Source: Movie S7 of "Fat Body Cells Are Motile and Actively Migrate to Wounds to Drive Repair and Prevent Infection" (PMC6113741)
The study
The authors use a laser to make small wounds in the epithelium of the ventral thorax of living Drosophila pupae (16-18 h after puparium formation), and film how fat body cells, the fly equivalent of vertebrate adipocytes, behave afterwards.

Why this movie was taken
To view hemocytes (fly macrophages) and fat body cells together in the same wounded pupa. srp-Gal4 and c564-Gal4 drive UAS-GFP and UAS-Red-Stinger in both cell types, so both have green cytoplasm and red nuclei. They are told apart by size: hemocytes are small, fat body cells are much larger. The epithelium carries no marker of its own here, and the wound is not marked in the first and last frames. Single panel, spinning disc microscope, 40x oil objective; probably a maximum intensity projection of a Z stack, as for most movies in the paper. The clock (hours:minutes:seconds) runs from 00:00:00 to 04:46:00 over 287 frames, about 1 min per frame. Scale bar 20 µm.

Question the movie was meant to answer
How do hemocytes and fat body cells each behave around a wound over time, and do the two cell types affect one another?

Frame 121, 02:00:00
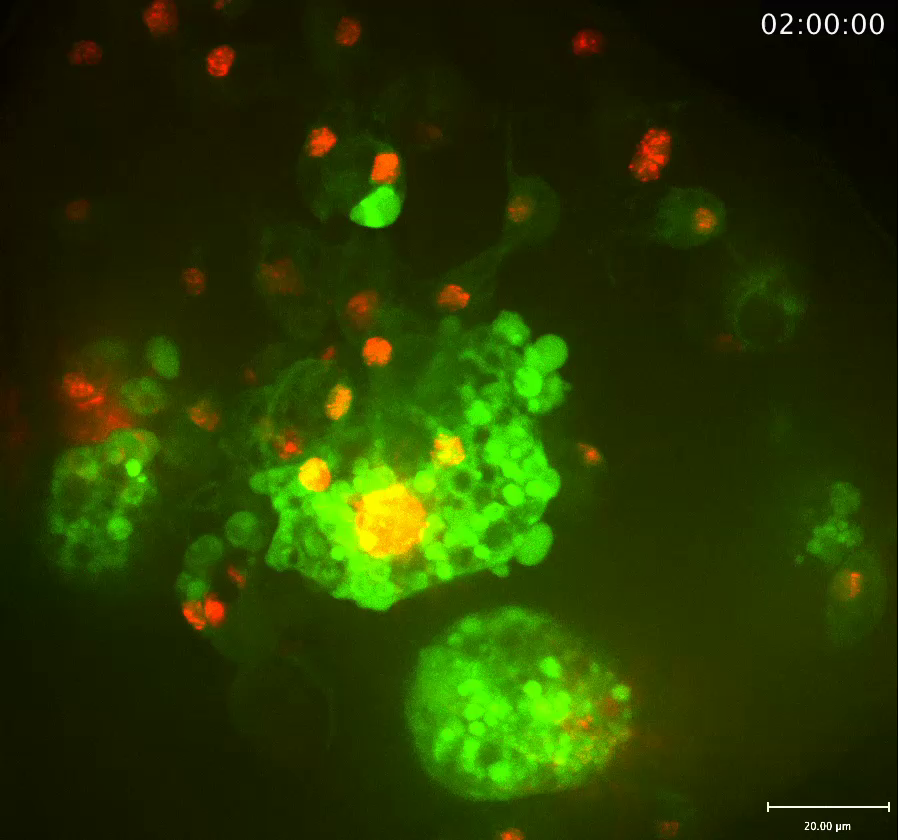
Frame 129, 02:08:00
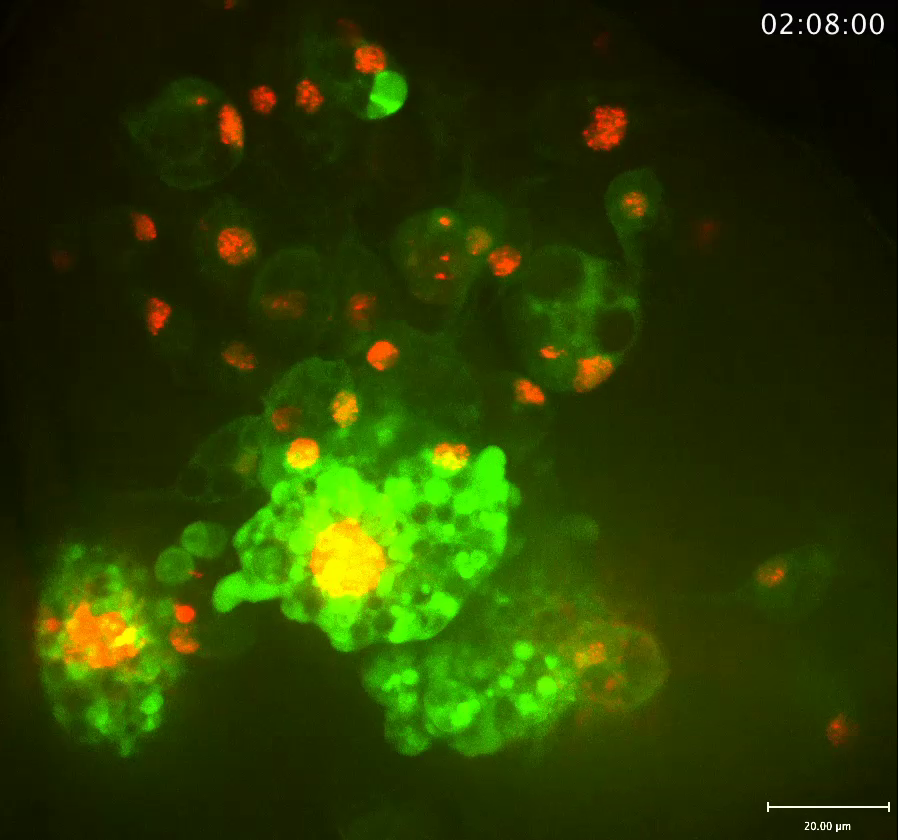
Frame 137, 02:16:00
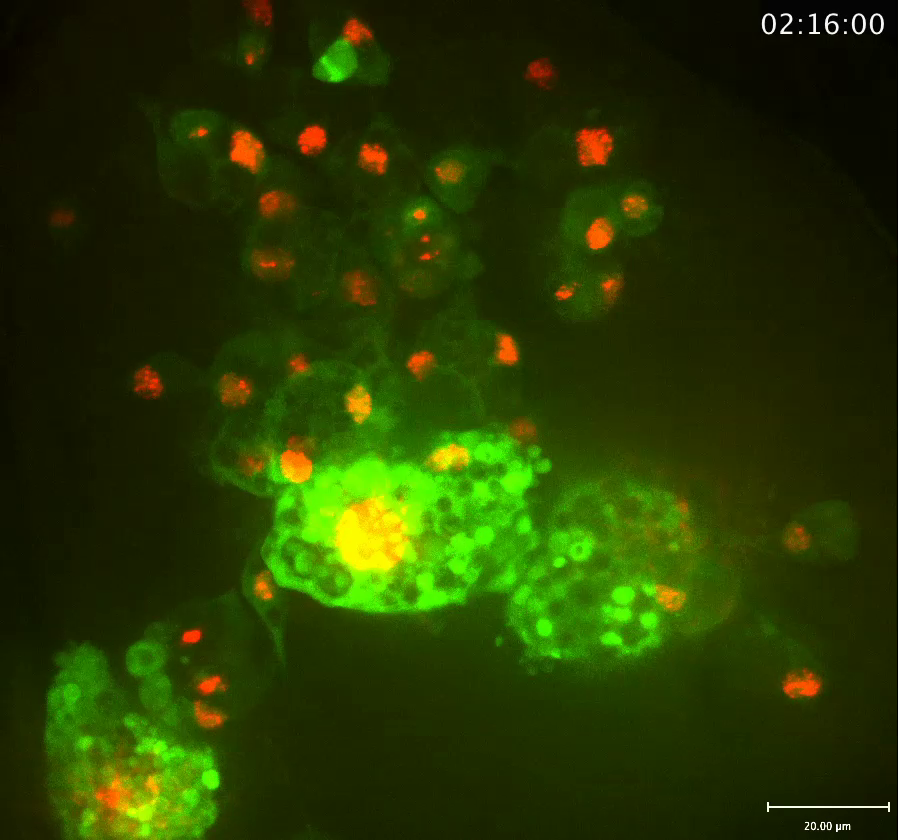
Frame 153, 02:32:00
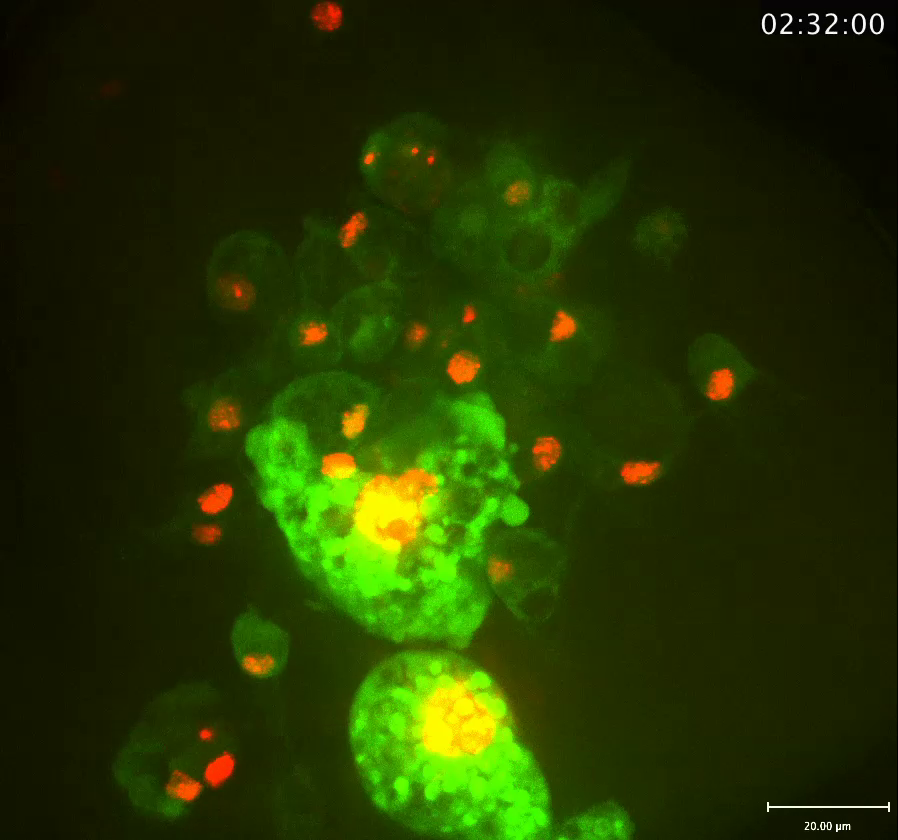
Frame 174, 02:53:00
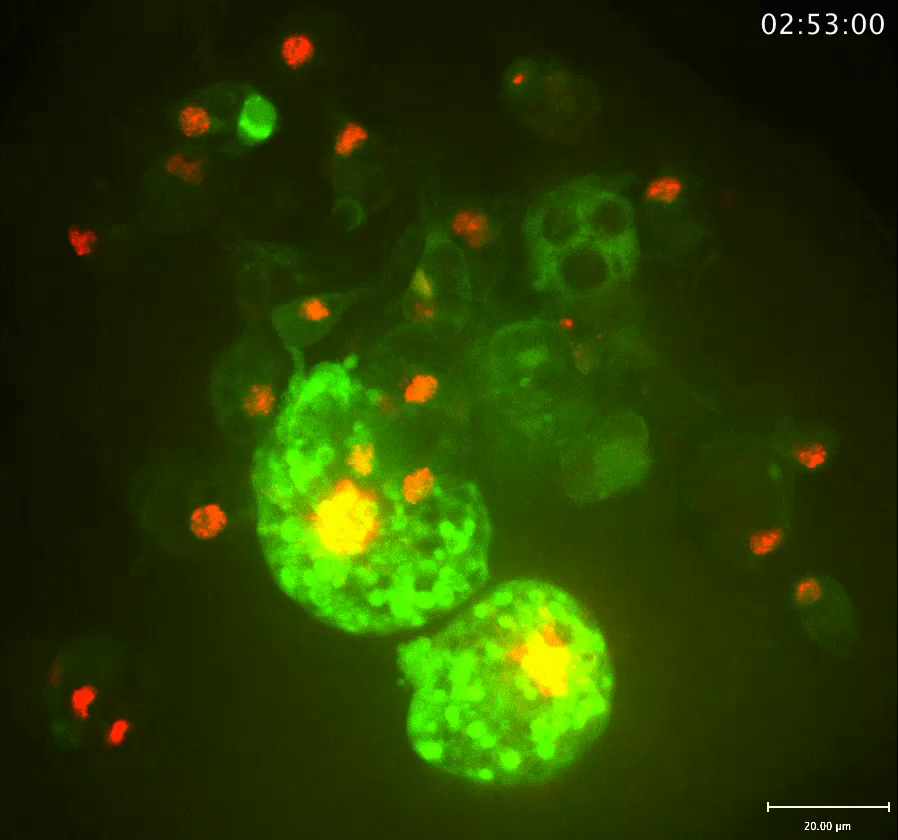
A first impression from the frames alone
A foamy hemocyte-like cell whose few large vacuoles give way to many smaller compartments, with a nucleus riding its rim. Seen: around 02:02-02:53 a cell has two to four large dark vacuoles. From about 03:04 to 04:46 a probably identical cell, about 21 µm across, is packed with many compartments and looks brighter with GFP than ordinary hemocytes. A hemocyte-sized nucleus stays on or beside its rim in nearly every sampled frame from 03:04 to the end, although its place on the rim changes. Inference: that is likely the cell's own displaced nucleus, making it a lipid- or debris-loaded macrophage resembling a vertebrate foam cell. It may be loading material shed by fat body cells.

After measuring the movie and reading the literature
A blood cell packed with bubble-like compartments
One fly macrophage-like cell near the wound carries a 21-23 µm body full of bubbles with a nucleus held at its edge, most likely a scavenger cell stuffed with swallowed tissue, which macrophages at this pupal stage are already known to become.

At 16-18 h after puparium formation, fly macrophages are eating dying larval tissue, so a vacuole-filled hemocyte is expected with or without a wound. The question is whether this foamy cell is more than that. Two needed tests cannot be run here: what the vacuoles contain, and whether body and nucleus lie in one cell. There is no lipid dye, and both cell types share the same colours.

The evidence is one cell in one movie. It drifts in at frame 121-122 already holding large vacuoles, can be followed with interruptions to frame 174, and is a clear round body 21-23 µm wide from frame 182 on. The blurred frames 175-180 make identity across the gap probable, not certain.

The claimed change from few large to many small vacuoles is not confirmed. More are detected late (median 10) than early (6.5), but the largest stays at 6-7 µm, small ones are present early, and the number does not rise after frame 190. Focus and orientation change across the gap.

The nucleus does ride the rim. Closeness alone is weak, since random circles score 62%. Tracking is stronger: the nucleus stays within 6 µm of the rim for 63 of 63 and 33 of 33 frames, while neighbouring nuclei leave within 6 frames. Tracking failed between these runs. Against a single loaded cell, the cap round the nucleus is dimmer than the body in 26 of 26 frames, and closer to ordinary hemocytes in 19 of 26. A dim hemocyte holding a bright object, perhaps a fat body fragment, therefore stays open.

Loading at this wound is unsupported. The cell was foamy on arrival, and other hemocytes held vacuoles and inclusions at time zero. None of 4 informative other movies shows a copy, though hemocytes in the two-colour movie have smaller vacuoles and inclusions. Red fat body puncta in or over small cells in mmc11 are a lead only.

Figure 4A shows this cell without comment. The authors mark its nucleus as a hemocyte at 4 h 16 and 4 h 30, yet their fat body outline includes it at 4 h 46. Figure S3 shows no such cell at printed size. The text reports hemocytes engulfing debris. The nearest paper opened, Regan and colleagues 2013, already describes enlarged, vacuolated hemocytes of this age, about 80% containing muscle.

What remains is one large example of a known state. The foam-cell label adds an untested lipid claim. Most likely this is known biology, with a small chance of fat body fragment uptake.

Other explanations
1. A nucleus-free fat body fragment or bleb stuck to, or only partly held by, a separate hemocyte; about 20%. For: brightness between hemocyte and fat body cell, sharp rim, dim cap; fat body cells bleb. Against: the same nucleus stays for 63 and 33 tracked frames; shedding was never seen; it lacks the bright granules that fill fat body cells here.
2. A small or partly imaged fat body cell; about 7%. For: the 4 h 46 outline in Figure 4A includes it. Against: 21-23 µm, no large polyploid nucleus, hemocyte mark at its nucleus in the two earlier panels.
3. A lipid-laden foam cell in the vertebrate sense, loaded from fat body cells at this wound; about 5%. Against: already foamy on arrival, no loading seen. No lipid marker. Weak lead: in mmc11 small green cells next to red-membrane fat body cells hold or overlie red puncta, uncounted, with hemocytes unmarked and autofluorescence or overlap not excluded.
4. Chance overlap of two unrelated cells in projection; below 1% for the late period given the tracking, though a lasting attachment remains rival 1.

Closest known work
Nearest: PMC3812043 (opened), Regan and colleagues 2013: metamorphosing hemocytes enlarge dramatically, gain vacuoles, hold up to ten apoptotic cells and huge muscle pieces, about 80% containing muscle by 18 h APF. Same: age, vacuolation, large phagosomes, nuclear fragments, no wound needed. Left as new: only one unusually large example followed for hours, with a dim cap; no established new mechanism.
PMC6101747 (opened passages): wounded pupal hemocytes phagocytose necrotic debris; no foam morphology in those passages.
PMC10560556 (opened passages): pupal hemocyte classes; no such cell in the passages returned.
PMC7612538, PMC7262594, PMC7428013 (listings only): corpse clearance by embryonic macrophages.
Four searches returned no title describing fly hemocytes as lipid foam cells; coverage is incomplete.

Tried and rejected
Nucleus-at-rim frequency as proof of ownership: rejected, random circles score 62%; replaced by frame-to-frame tracking. Gradual subdivision of vacuoles: rejected, no rise within frames 190-287 and large vacuoles persist. GFP gain as loading: not used, defocus halves the signal. Free-radius circle fit: jumped between edges, replaced by a constrained fit. Unwounded control: mmc3 has an unwounded part, but only c564-labelled cells and too little detail. My first reading that the authors never outline this cell as fat body: corrected after enlarging Figure 4A.

